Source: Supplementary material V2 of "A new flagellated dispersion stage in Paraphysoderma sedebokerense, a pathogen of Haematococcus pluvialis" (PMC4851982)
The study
P. sedebokerense is a blastocladialean fungus that infects and kills the green microalga Haematococcus pluvialis, grown commercially for astaxanthin. The authors keep strain PS1, isolated from outdoor cultures in Portugal, on a clonal Haematococcus host in liquid medium, and use light microscopy to describe the pathogen's dispersal stages and revise its life cycle.

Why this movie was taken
It is part of the description of the amoeboid cells found in infected liquid algal culture, and follows two amoebae. For such observations, culture is generally concentrated by centrifugation, resuspended in medium and mounted on a slide. Single panel, differential interference contrast; no fluorescent marker or stain is mentioned for this movie, so colours carry no label information. The small rods and dots in the field are not identified in the paper. Scale bar 10 µm. The file has 15 frames, about 8 distinct, played at 1 frame per second; the real interval between frames is not stated and no clock is printed.

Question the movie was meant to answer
How do two amoebae behave towards each other over time, and how do their shape and position change?

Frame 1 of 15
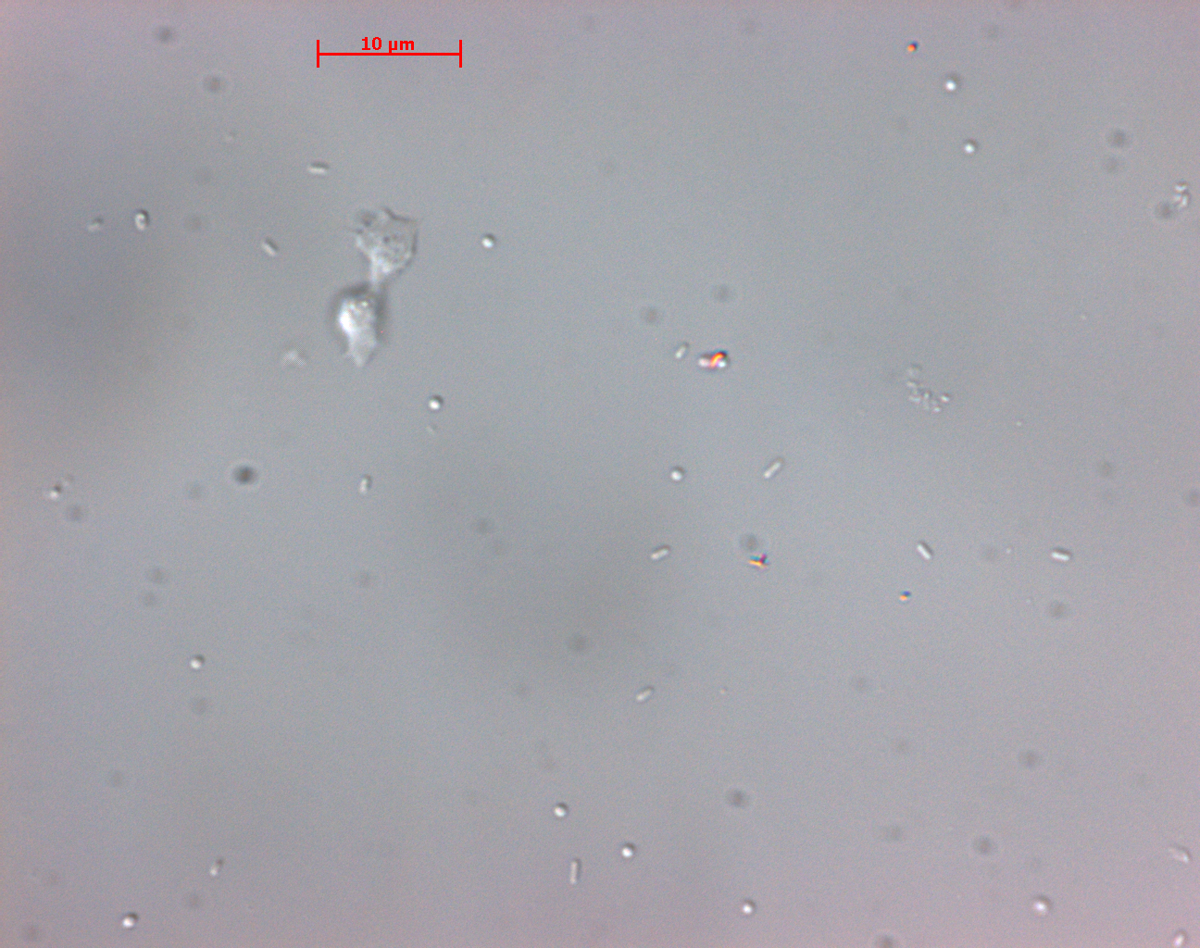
The two cells are wall-less amoebae of *Paraphysoderma sedebokerense*, a dispersal stage of this parasite of *Haematococcus*. With no rigid wall, an amoeba's shape is set by its cortex: in crawling amoebae generally, actin polymerisation pushes pseudopods forward, adhesion to the surface gives traction, and actomyosin contraction draws up the rear. For a parasite that must reach new algal cells, crawling probably lets it search surfaces. No algal host lies in this field, so the amoebae are seen apart from infection, and the test is how they behave towards each other.

At this moment they are joined, or at least touching, through a narrow neck. The upper amoeba is spread thin against the glass, about 4–5 µm across, with an angular margin of short projections and granules visible in its cytoplasm; it tapers into the neck. Its partner is thicker, giving much stronger DIC relief, with a rounded body at the neck and a tapered far end. One is therefore probably well spread and the other more contracted or less adherent.

A single frame cannot say whether the neck is cytoplasmic continuity or mere contact, nor whether the cells are meeting, fusing, separating or finishing division. The surrounding rods are probably bacteria.

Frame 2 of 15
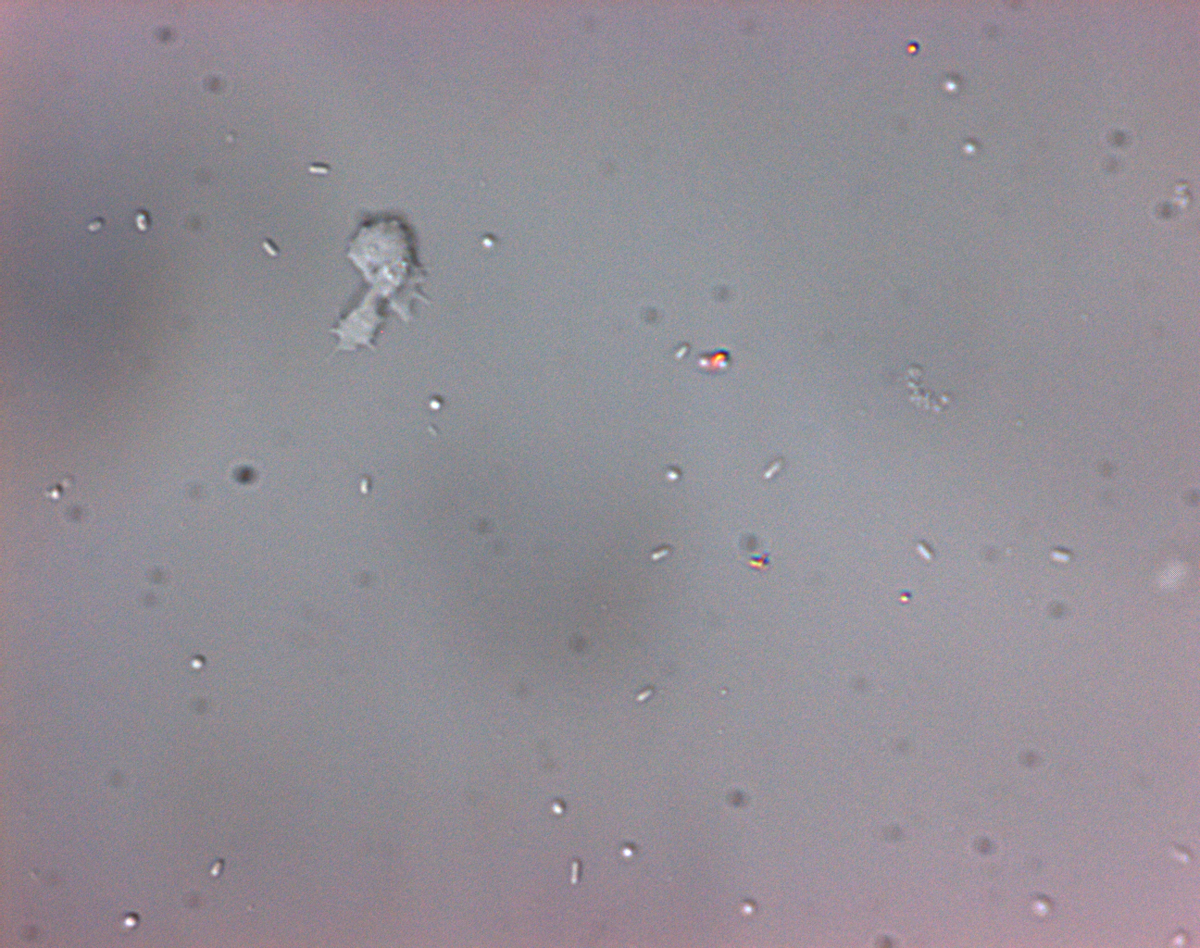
The pair has rebuilt its shape while staying in contact, so the difference between the two in the first frame was a passing state rather than a fixed property of either cell. The lower amoeba has lost its thick, rounded body and flattened into a thin lobe with pointed projections. The upper one has become bulkier and rounder, with granules clustered where it meets the neck, and a second spiny lobe has appeared beside the junction. The neighbouring bacteria have barely moved, which points to active cell movement rather than flow in the medium.

The thin lobes are probably actin-driven pseudopods gripping the glass, with spikes either pushed out or left as retraction fibres. The shift in bulk could mean cytoplasm passed through a continuous neck, but one cell flattening while the other rounds up, or partial overlap, would look similar. Sharper focus also exaggerates the fine margins. Neither fusion nor separation is shown yet.

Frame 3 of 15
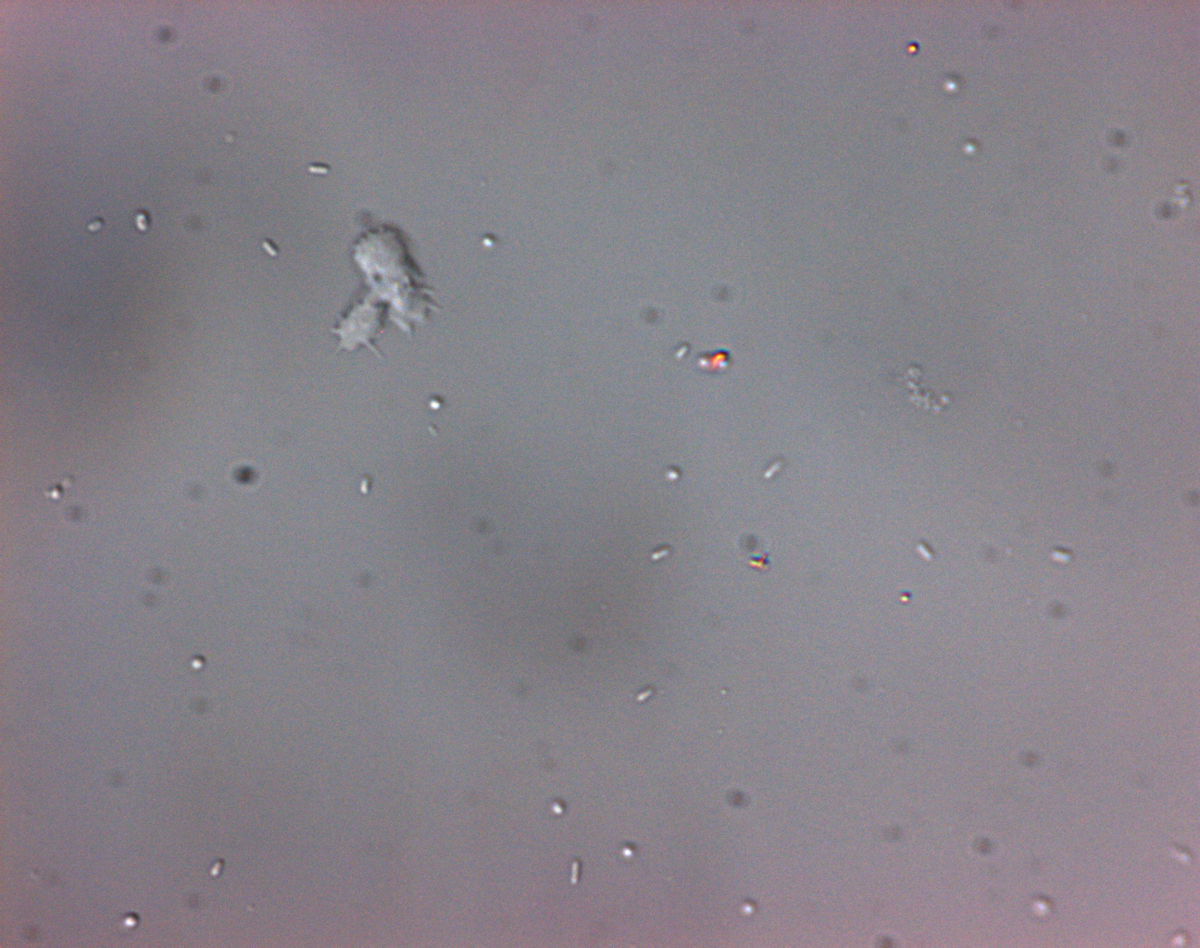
The upper amoeba is moving its bulk into the spiny lobe beside the junction, so that lobe now looks like its working front. The lobe has broadened, thickened and gained several pointed projections, while the opposite margin of the cell has drawn in towards the junction and the body has narrowed. Extension at one end with withdrawal at the other fits crawling, probably with actin pushing the lobe out and cortical contraction driving cytoplasm into it.

The lower lobe keeps its place but has become shorter and more compact, with a longer spike at its far end; its tip is probably still anchored to the glass. The two lobes now splay from the junction with a clear cleft between them, so the contact persists without visible merging. A small dark pit near the junction could be a vacuole or a gap between overlapping cells. It is also possible that both lobes are pseudopods of one amoeba, since no cell boundary is resolved.

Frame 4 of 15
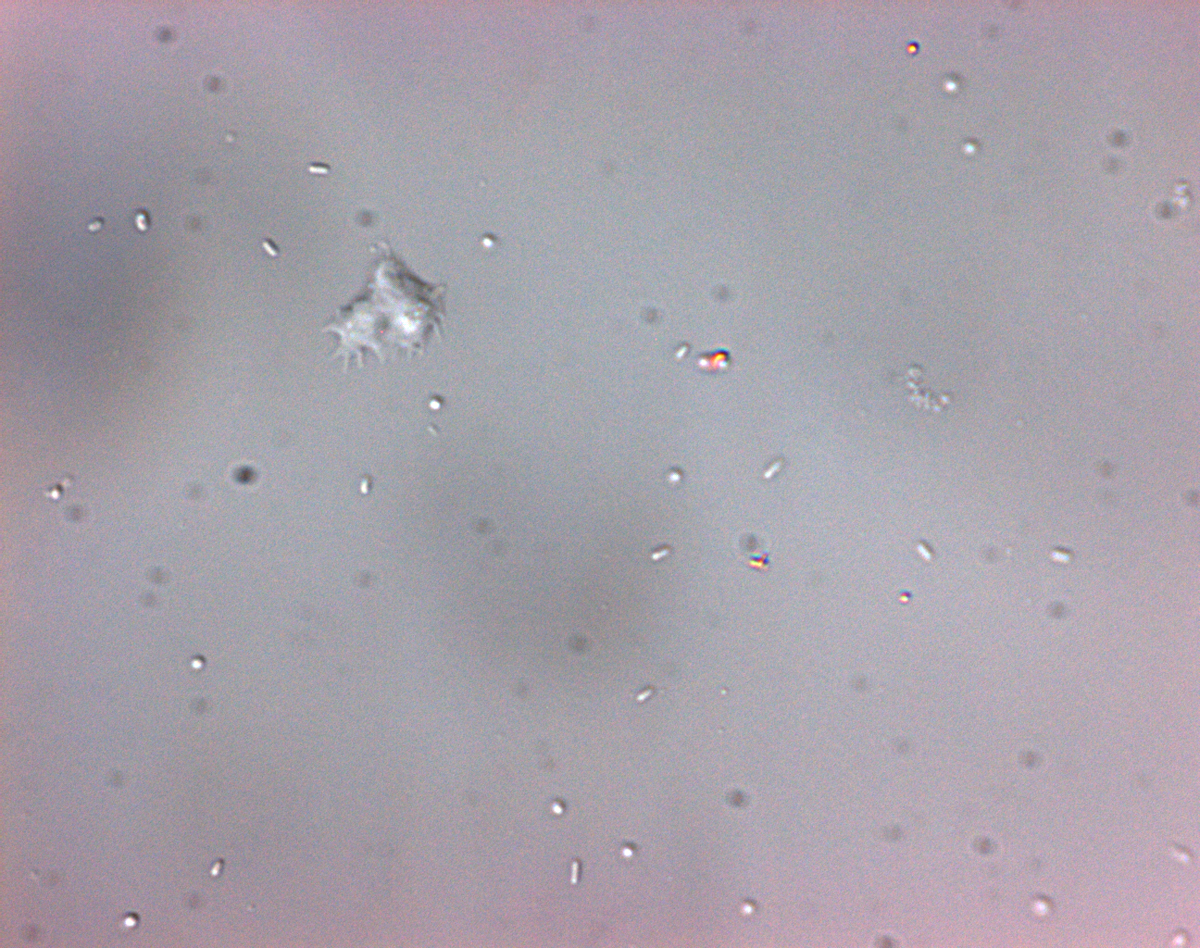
The two lobes have drawn together into one broad, roughly triangular mass, and the bulk of the pair has shifted toward their spiny margins. The upper body has withdrawn from its rounded far end and narrowed to an apex, where a few fine threads and beads remain, probably retraction fibres still stuck to the glass. Its cytoplasm now lies mostly in the lobe beside the junction, which is thick and granular, supporting the earlier reading of that lobe as the working front.

The lower lobe has spread again and carries more spikes, so both lobes now extend on the same side. This is probably actin-driven protrusion in front with cortical contraction behind.

The cleft has largely closed, leaving a dark spot between the lobes that could be an unfilled gap or a vacuole. The shared outline fits fusion, but close apposition, overlap or a single amoeba rejoining its own pseudopods would look the same, since no membrane between them is resolved.

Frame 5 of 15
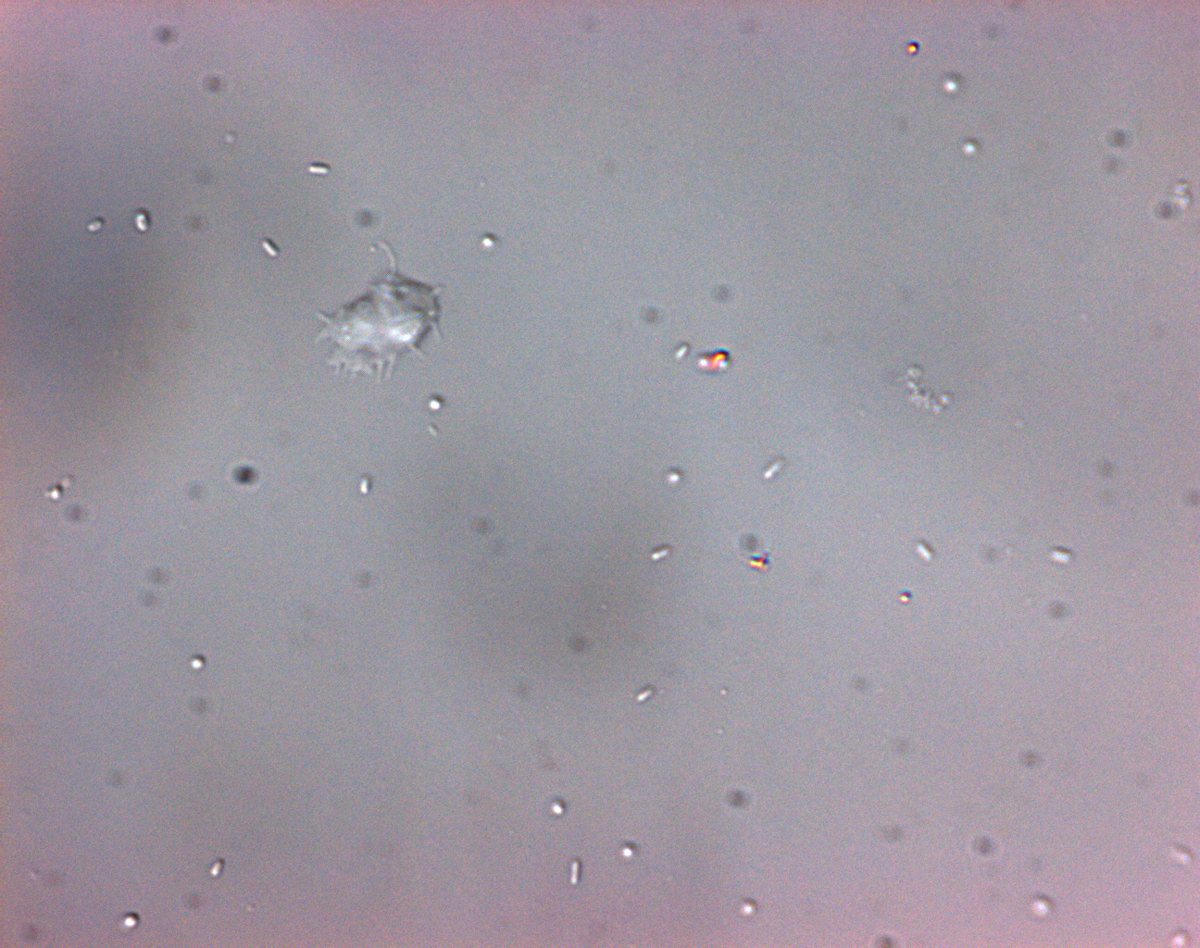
The pair now behaves as a single crawling body: the rear apex has been pulled in, and a thin, spiny sheet has pushed out along the opposite margin. The withdrawn apex leaves one long, curved thread ending near the bead seen before, which supports the reading of a retraction fibre still stuck to the glass. Its curve suggests that it is slack rather than tightly stretched. The new sheet is paler and flatter than the granular body behind it, as expected of an actin-rich front from which organelles are largely excluded, though actin is not labelled here.

The two lobes have become one compact oval, and the dark spot that lay where the cleft had been is gone. Cytoplasm probably spread over a remaining gap there. A separate small dark spot now shows near the rear, close to the base of the thread; it could be a vacuole or a thin region, and nothing shows that it is the same structure moved back. The lost cleft strengthens the case for fusion or for one amoeba reuniting its pseudopods, yet two tightly overlapping cells remain possible, since neither membranes nor nuclei can be followed.

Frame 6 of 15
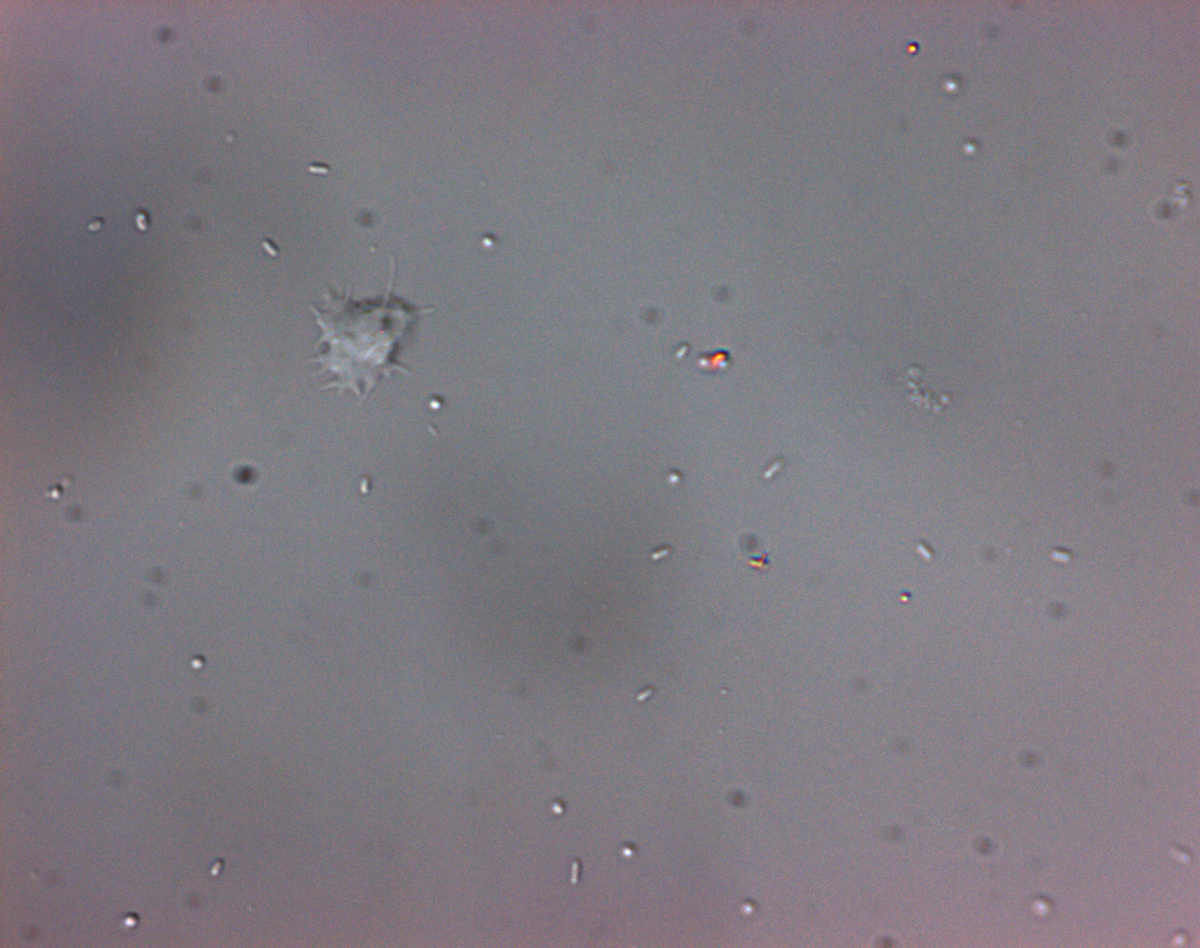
The merged body is flattening somewhat against the glass as it crawls on, and it is turning toward the side where the lower lobe used to be, its centre moving about 1.8 µm obliquely. The thick, granular oval has become a thinner, more even and angular sheet, with spikes around its advancing margin and along that side, while the covered area stays about the same. The opposite flank has pulled inward, leaving a slender spike behind. Actin-driven protrusion with new adhesions probably extends the leading side while cortical contraction retracts the flank; a slight loss of optical contrast accounts for part of the softer relief.

The rear thread is now straighter, and its tip has shifted by more than 1 µm while the nearby bead stayed put. That weakens my earlier reading of a thread still held near the bead; its tip has probably slipped or let go.

The dark spot near the rear is sharper than before and has travelled with the body, which fits a vacuole or a thin region carried by the cell better than a hole between cells fixed to the glass. No cleft has reopened, which still fits fusion, a single amoeba or close overlap.

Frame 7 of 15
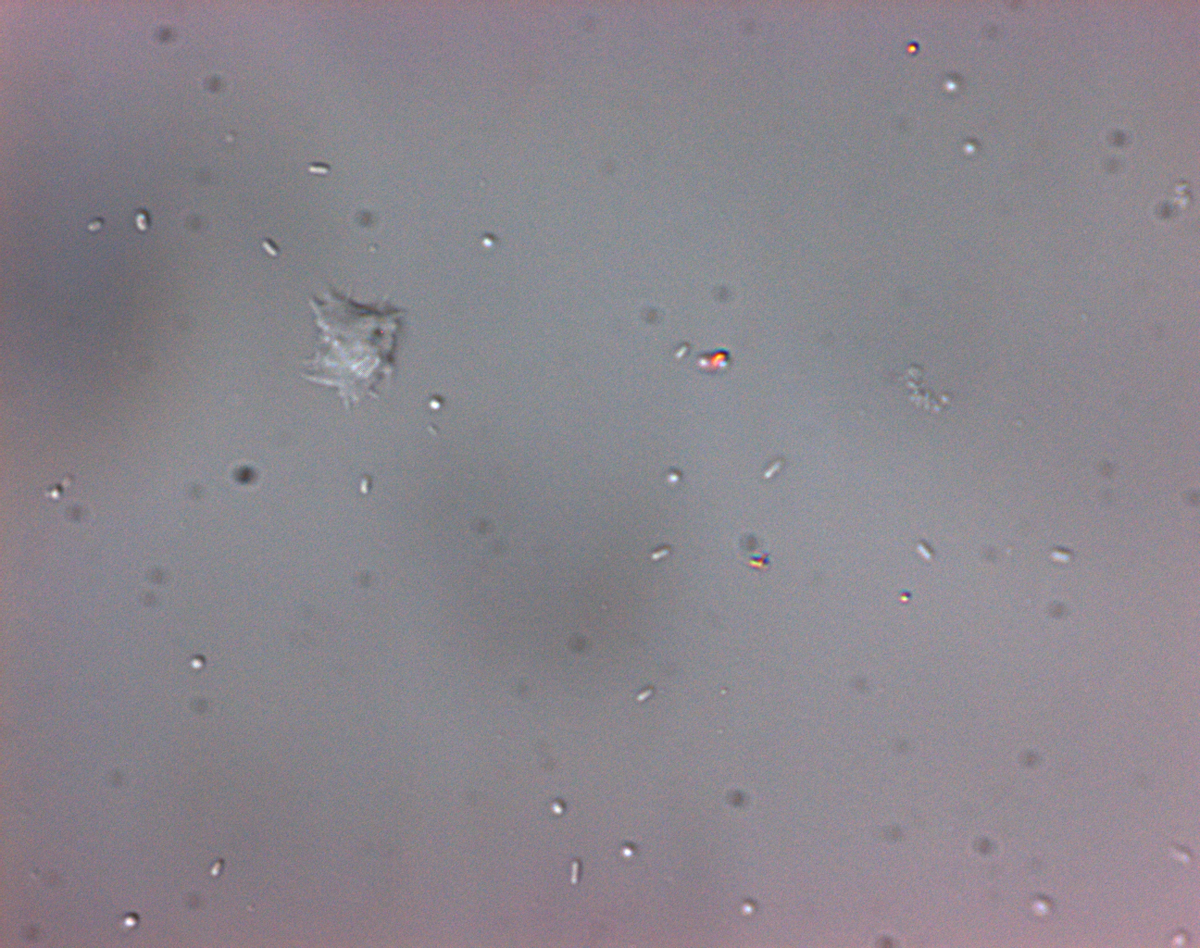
The merged body has finished drawing in its tail and is now reshaping more than travelling. The long rear thread is gone while the bead beside it stayed put, so the thread was probably resorbed after letting go, though breakage or loss of focus could also hide it. The slender spike on the trailing flank has shortened too, and that flank is straighter.

The cell has become roughly four-cornered, with spikes bunched at the corners and the rear edge bowed inward between two of them. Adhesions probably hold the corners while cortical tension pulls in the free edge. Spikes at the front have lengthened slightly, so protrusion continues with little net advance.

Bright parallel ridges now cross the cell near its front; these could be membrane folds formed as the surface contracts, or spikes on its upper face. The dark spot persists near the rear and has shifted slightly with the body, which favours a vacuole or thin region of the cell over a passing focus effect. Still no boundary divides the body, but fusion remains unproven.

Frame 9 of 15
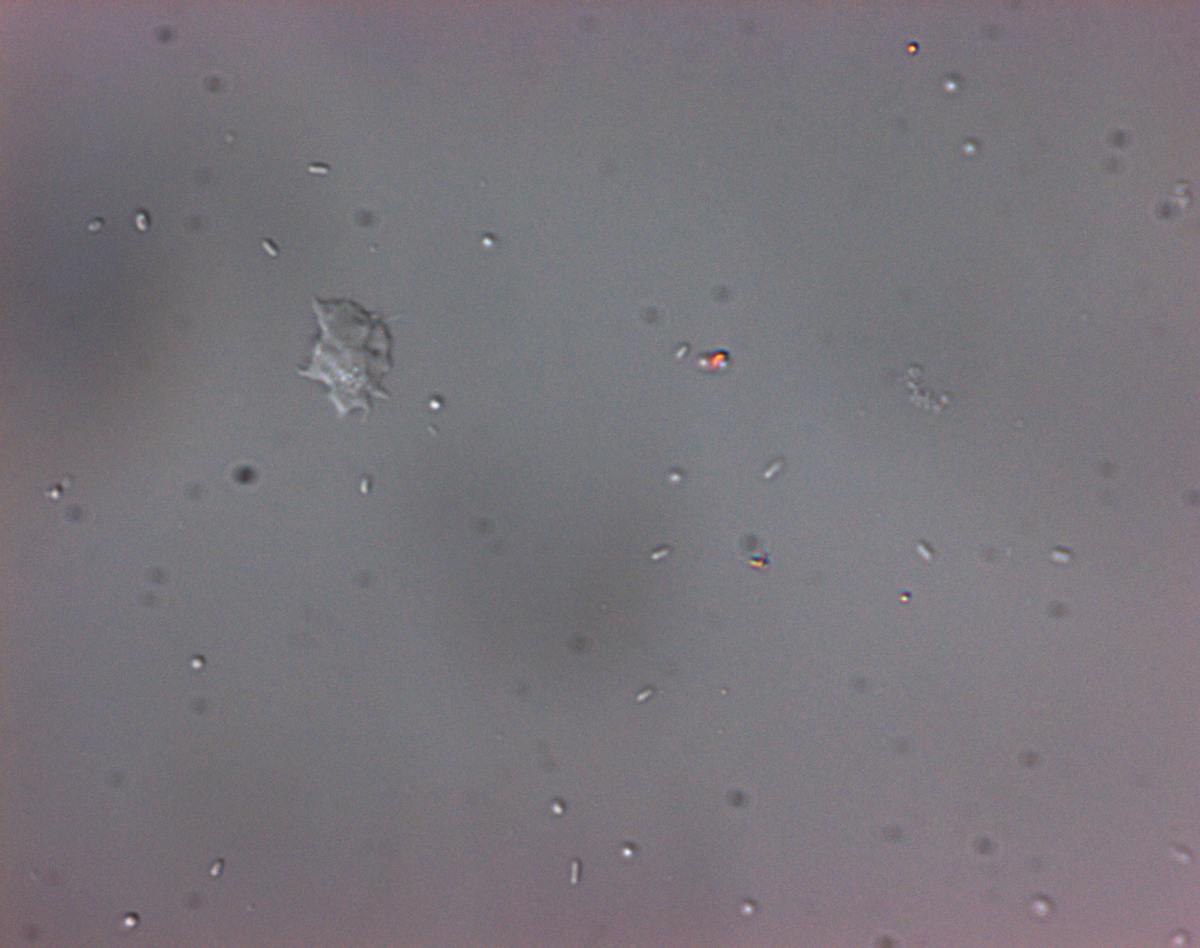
The merged amoeba is redistributing itself rather than spreading further: it has become slightly longer and narrower along its direction of travel, about 9 by 6.5 µm, while the area it covers is unchanged and its centre has advanced less than 1 µm. The parallel ridges have smoothed out and granules now show in that region, so the ridges were probably transient surface folds or upper-face spikes, lost as cytoplasm moved forward beneath them. At the front, fine spikes have given way to fewer, broad-based points joined by curved edges. Actin-rich membrane may have filled in between them while their tips stay attached, or the edge between fixed tips may have been pulled into arcs by tension.

The rear edge, bowed inward before, now bulges outward and is nearly smooth. One rear corner keeps its point; the other has pulled in, leaving a faint thread, probably a retraction fibre. Local release of adhesion and tension could let that margin round up, though renewed protrusion there is also possible.

A curved line now sets off a thin lobe along the trailing flank, beside the dark spot that has kept travelling with the cell. It may be a fold or the edge of an overlapping second cell, so complete fusion is less secure than the undivided outline suggested.

